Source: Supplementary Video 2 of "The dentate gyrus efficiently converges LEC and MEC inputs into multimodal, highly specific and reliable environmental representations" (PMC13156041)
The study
The authors use two-photon calcium imaging through a window over the hippocampus of head-fixed adult C57BL/6J mice running on a ball through 4-m-long virtual environments, familiar or novel, over five days. They record axons arriving in the dentate gyrus from the lateral or medial entorhinal cortex (LEC, MEC) and, in other mice, dentate granule cells.

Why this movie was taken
It is an example of the raw recordings of MEC axons, filmed in the middle molecular layer of the dentate gyrus while the mouse navigates. The MEC was injected with AAV1-hSynapsin1-axon-GCaMP6s, so labelled axons carry an axon-enriched calcium sensor (green, brighter when calcium rises). Rhodamine B, injected intraperitoneally, labels blood vessels (red) and helps to find the same field again each day. Single panel, single imaging plane. Recordings were acquired at 15.5 frames per second; whether the movie's frames are raw, averaged or sped up is not stated. No clock or scale bar is visible in the frames supplied, and the environment and day are not stated.

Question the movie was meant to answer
What calcium activity do MEC axons in the dentate gyrus show during navigation, and how does it vary between axons and over time?

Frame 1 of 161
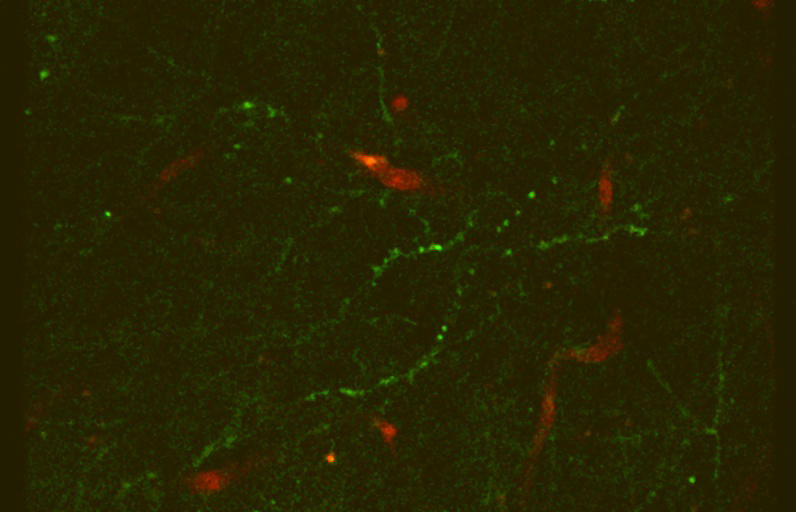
Axons from the medial entorhinal cortex run here through the middle molecular layer of the dentate gyrus, where, as known from other work, they excite granule-cell dendrites and bring in information about position and movement. The swellings strung along each axon are probably en passant boutons. When a spike arrives, voltage-gated calcium channels open, calcium triggers glutamate release, and axon-GCaMP6s brightens as it binds that calcium. The sensor decays over roughly a second, so closely spaced spikes blur into one transient. Granule cells are unlabelled, so the movie tests what the input carries, not what its targets do with it.

At this moment only a few axons stand out: two long, beaded stretches near the middle of the field, some fainter branches, and scattered puncta that may be boutons or axons crossing the plane. Most of the neuropil is dim, which fits sparse activity but also weak expression or axons lying out of focus. A single frame cannot separate active calcium from resting sensor fluorescence, so the bright stretches are only candidates for firing axons. Gaps along them probably mark where they leave the thin optical plane. Rhodamine B fills short vessel segments between the axons, giving landmarks that should not follow neuronal activity.

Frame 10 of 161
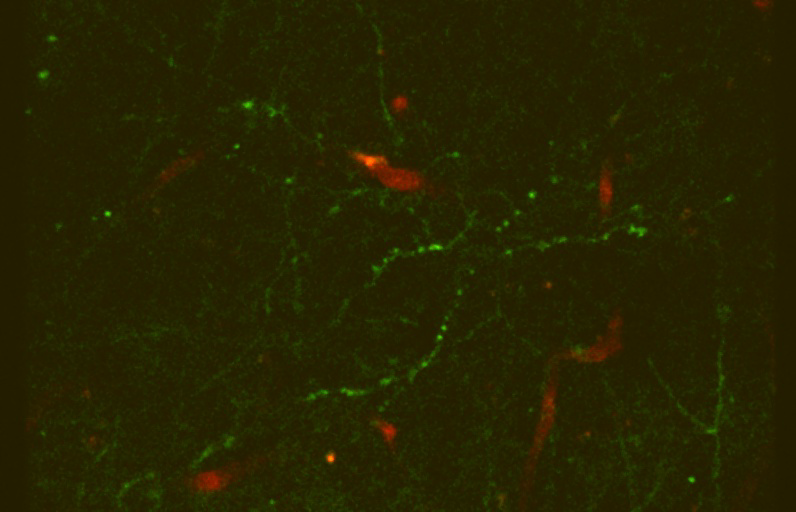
The MEC axons show no burst yet, but they do not all hold the same level. The upper of the two central beaded axons loses about a fifth of its signal along its whole beaded stretch, and the axon descending toward the upper vessels dims slightly too. The lower central axon barely changes. A selective fall of this kind is what calcium clearing after earlier firing would give, so the upper axon's brightness at the start was probably partly activity.

A thin vertical fibre left of centre rises from near background, possibly a weak calcium increase. Other faint axons become easier to trace mainly because the background grain falls: that grain persists over about seven frames, so each displayed frame appears to be a running average that is still filling here. Any spike-evoked rise will therefore look spread over about seven frames, or 0.45 s if these are acquisition frames.

The Rhodamine B vessels and the small bright puncta keep their places and nearly their brightness, which argues against a focus change.

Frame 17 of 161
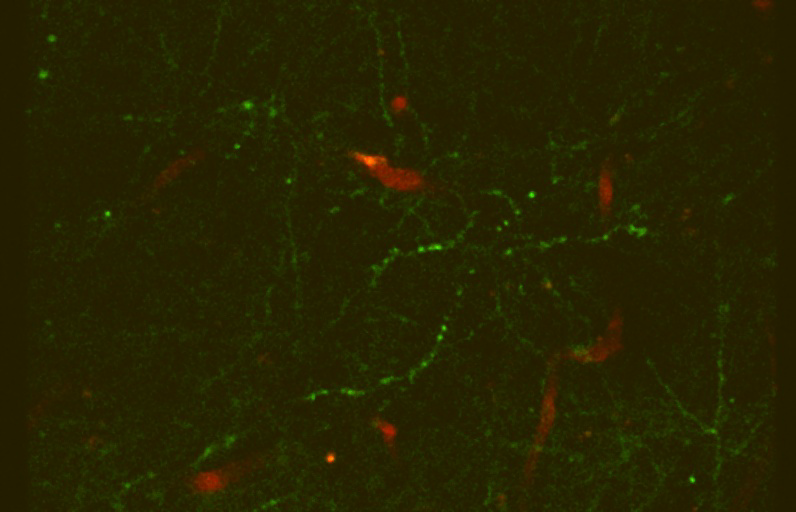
One set of MEC axon segments now switches on together, the first clear sign of spike-evoked calcium. From about frame 12, the upper descending axon, the arch above the central axons, its continuation toward the bent vessel, the upper-right axon, part of the upper-left fibres and the fibre crossing the long vessel all rise, most of them from near background. Segments far apart in the field start within a frame or two of each other. Action potentials invade all branches of an axon almost at once and open calcium channels at each bouton, so these pieces are probably branches of one axon, or a few axons firing together. The rise takes about as long as the running average would stretch a fast one.

The neighbouring descending axon, the lower central axon and the far-right axon do not take part, so this is not a change in the whole field. Small puncta and the vessels stay steady, which makes a depth shift unlikely; local changes inside the long vessel are probably blood cells and dye moving through it.

The arc suggests that some puncta near it sit on or beside one axon, though they do not brighten with it.

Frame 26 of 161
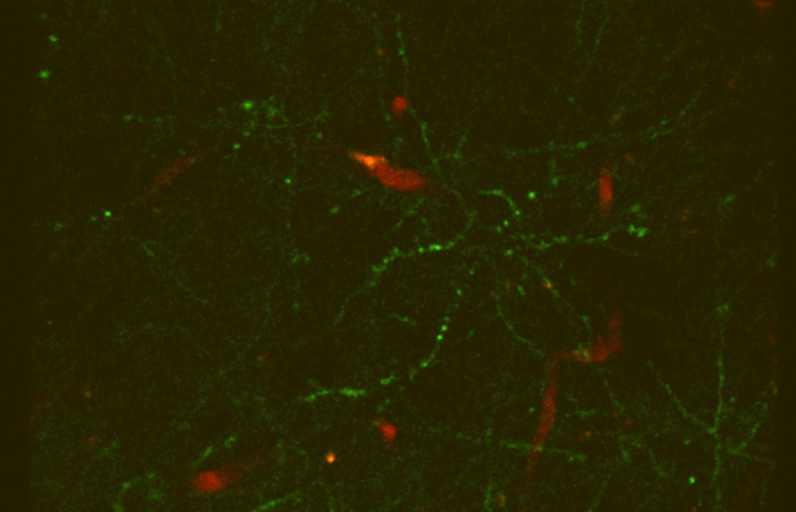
The same set of MEC axon segments keeps gaining calcium, with a second step near the end of the interval. The upper descending axon, the arch, the upper-right axon and the fibre crossing the long vessel climb in parallel, as expected if another group of spikes adds to calcium that axon-GCaMP6s has not yet released.

Beside it, the companion descending axon fades steadily, so the two run side by side but carry different signals. The thin vertical fibre left of centre also dims after its earlier rise. A new group begins to brighten: the long axon left of centre becomes faintly traceable, and the branch beyond the bent vessel starts upward.

Neighbours moving in opposite directions could suggest a change of depth, but the small puncta lying among them would then change as well, and they do not. Staggered firing in different axons fits better. The brightest beads of the upper central axon hold for now, while the small beads higher on the lower central axon keep a constant signal that probably reflects resting sensor or autofluorescence.

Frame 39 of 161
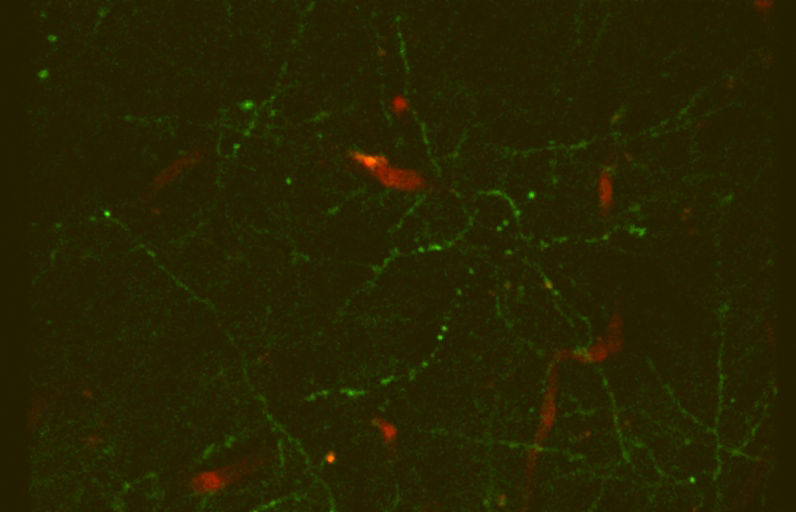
A second set of MEC axons now fires. The long axon left of centre brightens along its whole in-plane length, and the branch beyond the bent vessel and the axon descending through the upper left rise over nearly the same frames, reaching about half of their gain between frames 29 and 37. Their similar course across the field suggests common drive or branches of one axon. This set starts more slowly than the first, as if spikes accumulated over about 20 frames instead of arriving in one burst.

The first set, including the arch and upper descending axon, pauses at a high level, so the two sets carry different signals. This also suggests that the branch beyond the bent vessel is not a continuation of the arch axon, although the two nearly meet there.

The upper central beaded axon dims by about another fifth, probably as calcium clears, and the curved fibre down to the bent vessel falls and partly recovers. The bright varicosity at the top of the left-of-centre axon does not change as that axon rises, so it may be a separate punctum. Vessels and puncta remain stable.

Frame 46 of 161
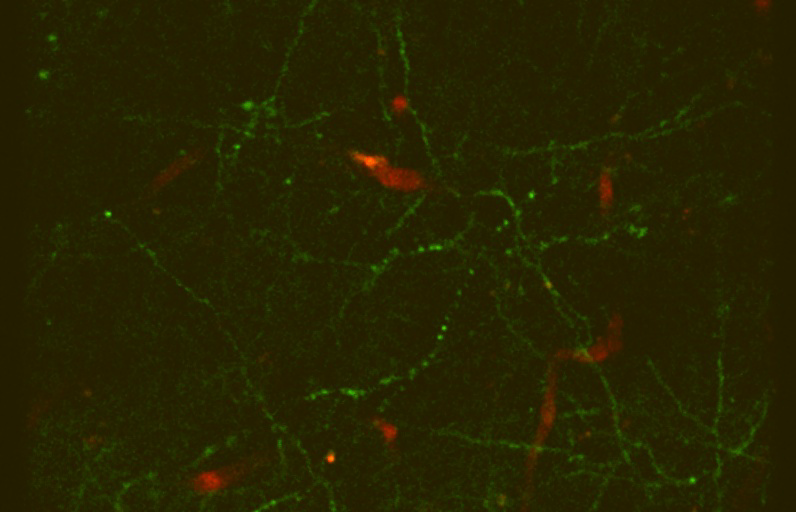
The first set of MEC axon segments gains another step of calcium around frames 41–43. The upper descending axon, the upper-right axon, part of the upper-left fibres and the fibre crossing the long vessel rise together by roughly a third, while the arch, already bright, gains little. A repeat step shared by the same widely separated segments, on top of a signal that has not decayed, is what renewed spiking would produce.

The second set reaches its plateau: the left-of-centre axon and the branch beyond the bent vessel hold their level as the upper-left descending axon finishes rising. The fibre leading into the upper central beaded axon from the left also brightens, and the companion descending axon shows a small rise of its own.

Held signal without decay means that firing probably continues in both sets, because GCaMP6s would otherwise start to fade over this time if these are acquisition frames. A depth change is not needed: the small puncta scattered between these axons keep their brightness, and none of them shows the step.

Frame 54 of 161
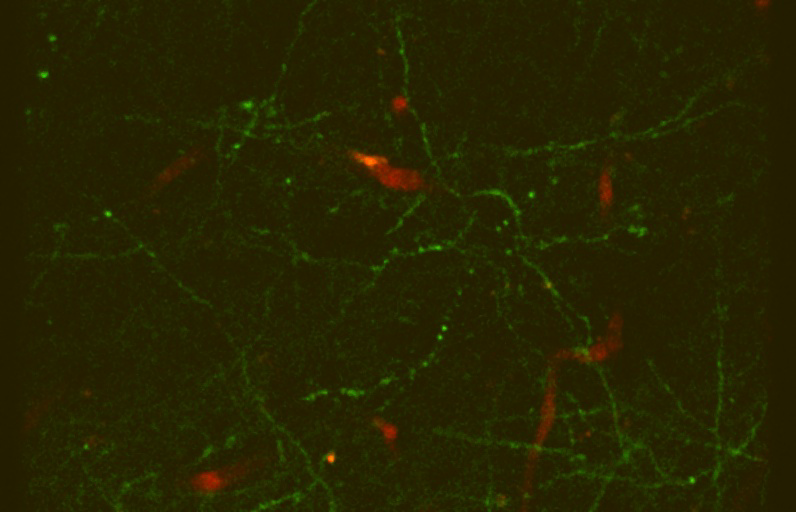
Another MEC axon becomes active as the earlier sets continue. A thin fibre entering from the left edge rises from weak to clear within about eight frames and runs up to the left-of-centre axon. Because that axon holds its level along both its upper and lower stretches while the newcomer triples, the two probably cross and do not share spikes.

The first set takes a further step late in the interval: the arch, the upper-right axon and the short fibre beside the upper central beaded axon brighten together. Part of the upper-left fibres dips and then rises sharply with them, which supports renewed spiking more than a slow change of focus. The companion descending axon falls back after its small rise, and the upper-left descending axon eases slightly.

The upper descending axon now runs almost without a gap into the arch, and they have risen and paused together so far, so they are probably one axon. The small beads on the lower central axon barely change, which fits resting fluorescence or autofluorescence.

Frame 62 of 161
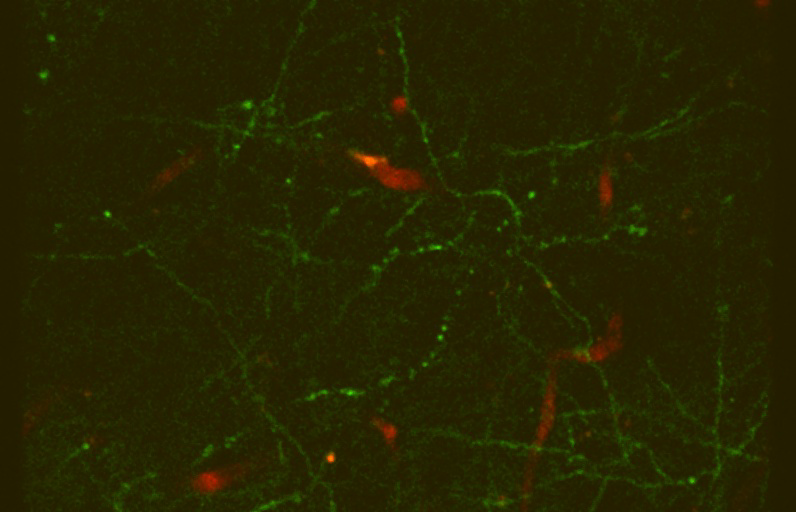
The first set of MEC axon segments reaches its strongest signal, near frame 57, and then holds or eases slightly. The upper descending axon, the arch, the upper-right axon, part of the upper-left fibres and the fibre crossing the long vessel crest together. A common peak across separate segments is hard to explain by tissue tilting through the plane, and again suggests a shared train of spikes.

The second set begins to separate. The left-of-centre axon loses only a little along both stretches, whereas the branch beyond the bent vessel, which peaked earlier, falls by about a quarter. The left-edge fibre stays near its plateau, so it has its own timing. A thin vertical fibre left of centre starts to rise again, while the link into the upper central beaded axon keeps about the same level.

The long vessel shows a brighter patch along part of its length, but other vessels and the small puncta do not change, so this is probably blood cells and dye redistributing inside that vessel and not a shift of the imaging plane.

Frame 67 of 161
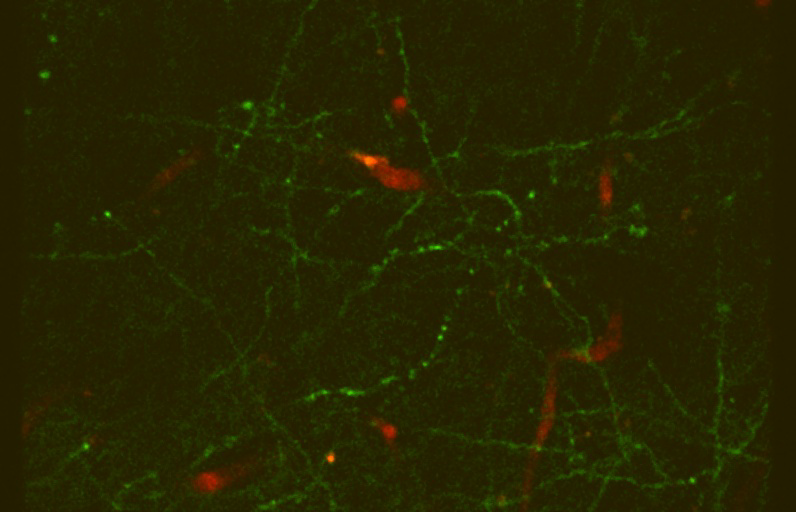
The second set of MEC axons starts to lose calcium. The left-of-centre axon dims by about a seventh along both its upper and lower stretches, and the branch beyond the bent vessel declines with it. A parallel fall along the length of the axon, after a shared rise and plateau, is what clearing calcium and release of it by axon-GCaMP6s would give once firing slows.

Other axons move differently at the same time. The left-edge fibre that meets the left-of-centre axon stays at its plateau, which again supports a crossing. The left-hand stretch of the lower central axon brightens by about a fifth and the upper central beaded axon gains slightly, the vertical fibre left of centre rises further and a curved fibre strengthens across the fading axon. These are probably independent calcium increases.

The first set eases from its peak but remains bright. Small puncta hold their brightness and width, including three beads on the lower central axon whose neighbouring stretch is brightening, so better focus is an unlikely cause.

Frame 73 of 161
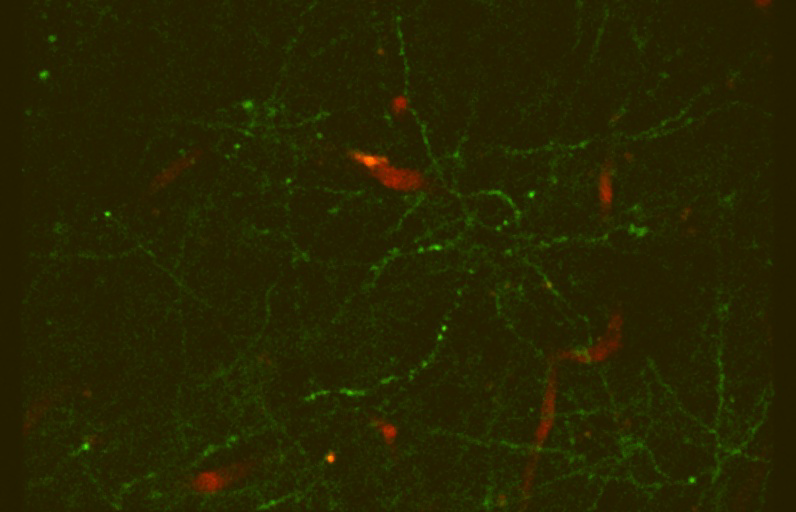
The second set of MEC axons fades quickly now. The lower stretch of the left-of-centre axon loses about two fifths of its signal in six frames, and the branch beyond the bent vessel and the upper-left descending axon fall by about a third; the left-edge fibre begins to decline a few frames later. This is probably calcium clearing after the firing of the previous frames. The upper stretch of the left-of-centre axon falls less, perhaps because the crossing left-edge fibre adds signal there.

The first set separates from it: the arch and the upper-right axon weaken while the upper descending axon holds. By contrast, a short fibre at the lower left brightens by about two fifths, and a fibre near the top edge strengthens, so other axons are entering their own active periods. A shared drop in MEC input, for example if the mouse slowed, would not explain these gains.

A line right of the upper vessels, leading to the upper central beaded axon, also becomes easier to follow. It gained almost nothing as the upper descending axon brightened many-fold, so it is probably a different axon.

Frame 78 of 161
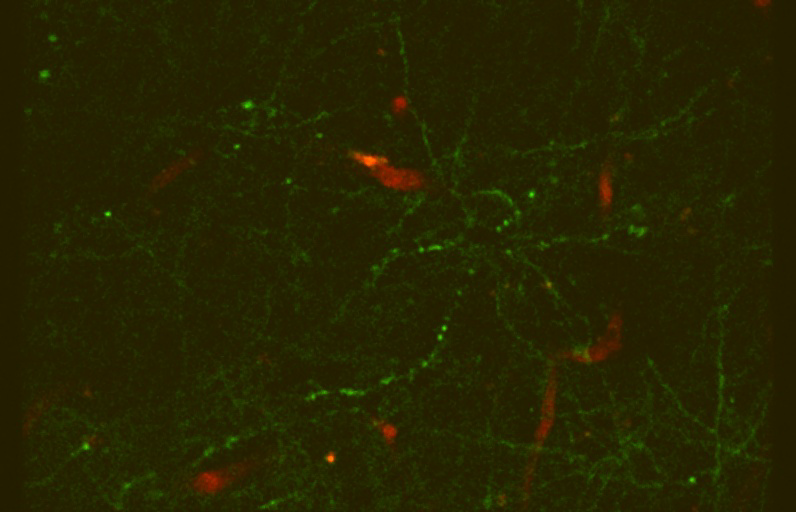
The first set of MEC axon segments now declines in unison. The upper descending axon, the arch, the upper-right axon and the fibre crossing the long vessel lose between a sixth and a third of their signal over the same five frames, as expected if their shared spiking slows and calcium is pumped out of the boutons. Their fall follows the second set's by roughly ten frames, so the two sets are active over staggered but overlapping periods.

The curved fibre left of centre drops by nearly half, the link into the upper central beaded axon by about half, and the left-edge fibre continues to dim. The lower-left fibre and the lower central axon hold their level, so the loss is not a general fall in brightness from bleaching or focus.

The curved fibre reaching down to the bent vessel is little changed, and the line right of the upper vessels also keeps its level as the upper descending axon fades beside it, which supports their being separate axons. The small puncta and the vessels remain steady.

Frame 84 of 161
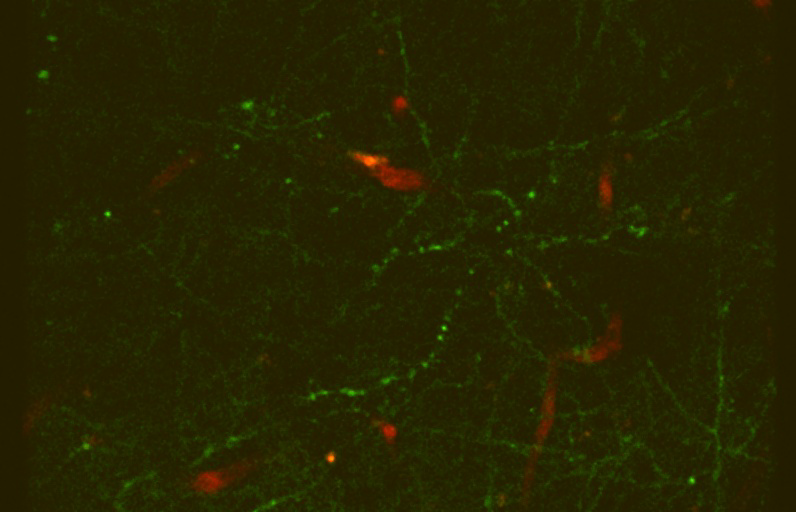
The second set of MEC axons completes most of its decay. The lower stretch of the left-of-centre axon is down to about a quarter of its plateau, and the branch beyond the bent vessel and the upper-left descending axon are similarly low. The left-edge fibre, which started later, has now fallen by more than two thirds. The decay constant is about 18 frames, or 1.2 s if these are acquisition frames. In sensory-neuron cell bodies, GCaMP6s decays with a time constant near 0.7 s after single spikes (PMC5898788), so a slower fall after a spike train, smoothed by averaging, is plausible for calcium.

The first set stops falling and levels off well above its starting brightness, except near the arch, where the descending axon dips. The cluster of boutons at the right end of the central horizontal axon brightens slightly while the lower-left fibre dims.

The lower central axon and the constant puncta hold, so bleaching or defocus cannot account for the decay elsewhere.

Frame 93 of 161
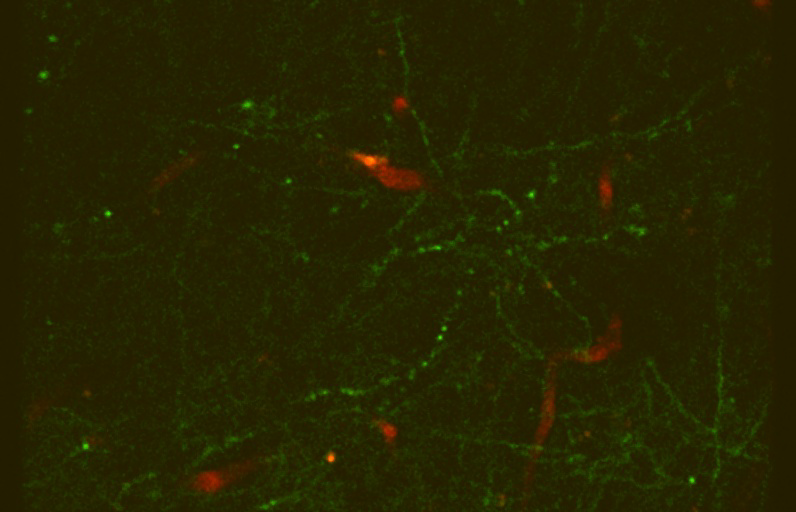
The first set of MEC axon segments shows a small new calcium rise that crests near frame 90. The upper descending axon, the arch, the upper-right axon, part of the upper-left fibres and branches at the lower edge and lower right all gain about a fifth within a few frames and then begin to fall. The same members rising together again suggests another short group of spikes in one branched axon, or in axons sharing input.

The upper central beaded axon and the central horizontal axon rise at about the same time, so some drive may be shared more widely, and the left-edge fibre follows a few frames later. The left-of-centre axon does not respond. Meanwhile, the left-hand stretch of the lower central axon loses about a quarter of its signal, while the three bright beads higher up do not; they therefore behave differently from the axon they appear to lie on.

Fibres near the bottom of the long vessel and beside the oblique branch start to brighten. The far-right axon is unchanged. With puncta steady, these opposite changes are best read as separate activity.

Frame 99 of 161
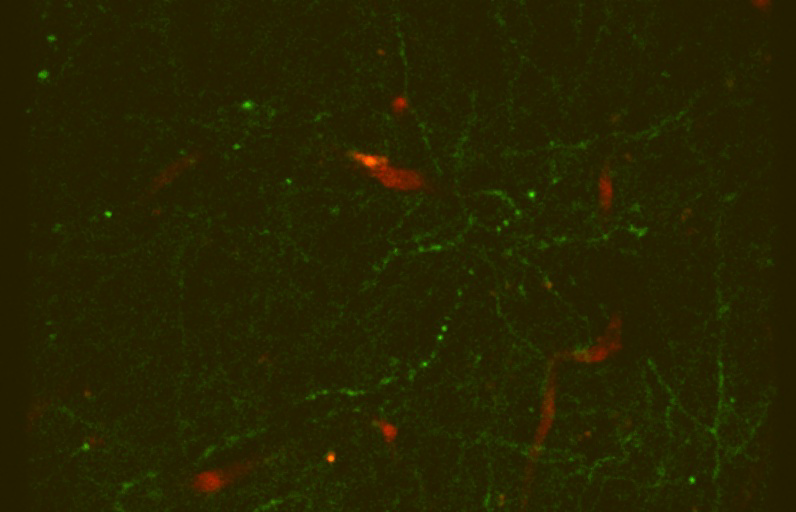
The first set of MEC axon segments loses its small calcium rise, with the upper descending axon, the arch, the upper-right axon and part of the upper-left fibres all fading in step. The left-edge fibre and the bouton cluster on the central horizontal axon decline too.

Against this trend, a thin fibre forking from the oblique branch near the far-right axon doubles its signal, and another appears from near background close to the top edge. Both gains are quick and confined to single fibres, so they probably mark brief firing in axons that had been quiet. The line right of the upper vessels also gains a little, while the curved fibre reaching the bent vessel barely changes.

The active population is therefore changing membership: as the most prominent group quiets, sparse single axons become visible. The three brightest beads of the lower central axon persist as its left-hand stretch weakens slightly, again favouring resting sensor or autofluorescent material. The vessels and other puncta stay stable.

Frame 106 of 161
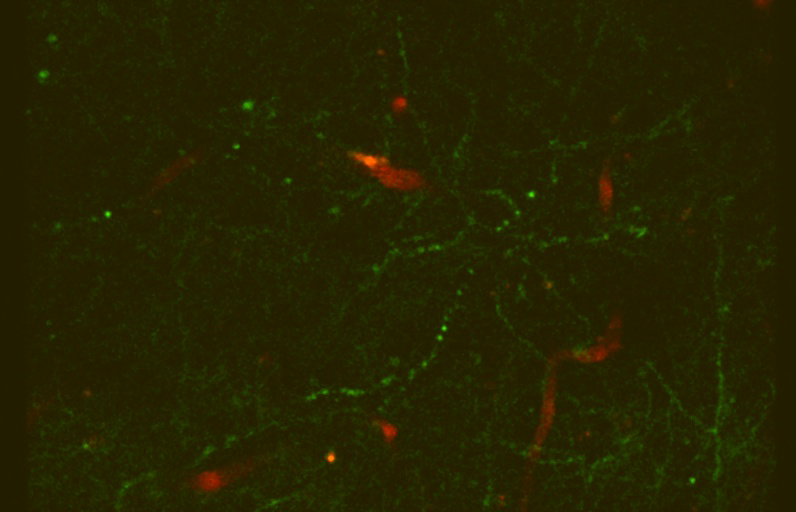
The first set of MEC axon segments keeps decaying: the upper descending axon, the arch, the upper-right axon and the fibre crossing the long vessel each lose between about a tenth and a third of their signal. Because they fall together while many other axons do not, calcium clearing after shared firing remains the best explanation.

The fibre forking from the oblique branch and the one near the top edge have already dropped to about three fifths of their peaks. Each rose and fell within roughly 15 frames, about a second if these are acquisition frames, so both look like brief calcium transients. A fibre across the lower end of the long vessel grows stronger.

The left-hand stretch of the lower central axon partly recovers, by about a sixth, although the three beads higher up do not follow. A modest calcium rise is possible in that stretch if the beads are not sensor-filled boutons of the same axon. The far-right axon stays near its earlier level, and puncta and vessels hold.

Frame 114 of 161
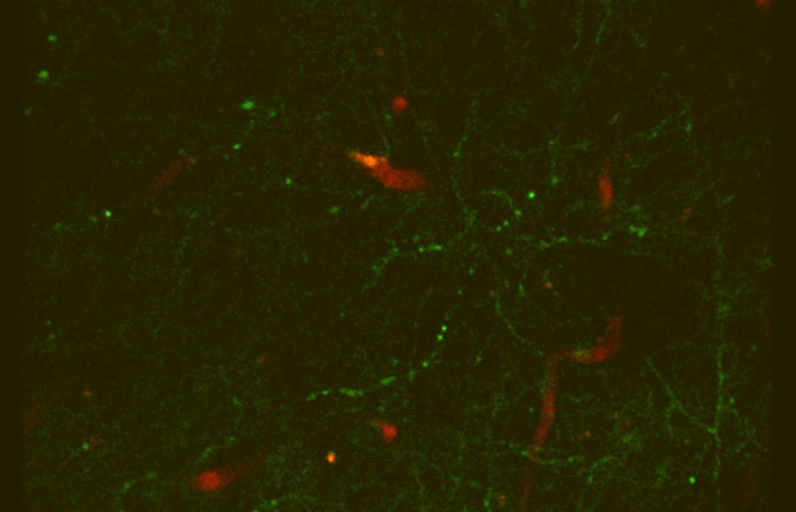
The first set of MEC axon segments approaches its starting level. The vertical axon above the upper vessels, which is the upper part of the descending axon, halves, and the continuation of the arch toward the bent vessel and the upper-right axon also weaken. The decay constant of this fall is about 20–25 frames, roughly 1.5 s if these are acquisition frames, slow enough to suggest that some firing continued as calcium cleared. The lower-left fibre also loses about half its signal.

A different group begins to stir from about frame 110. A fibre below the upper central beaded axon, another running obliquely up from the lower central axon and one beyond the long vessel lift from near background. The bouton cluster of the central horizontal axon and the fork on the oblique branch gain as well, while the far-right axon is steady.

The line right of the upper vessels stays bright as the upper descending axon fades, so the two are separate axons. Puncta and vessels do not change, so these opposite trends probably reflect activity.

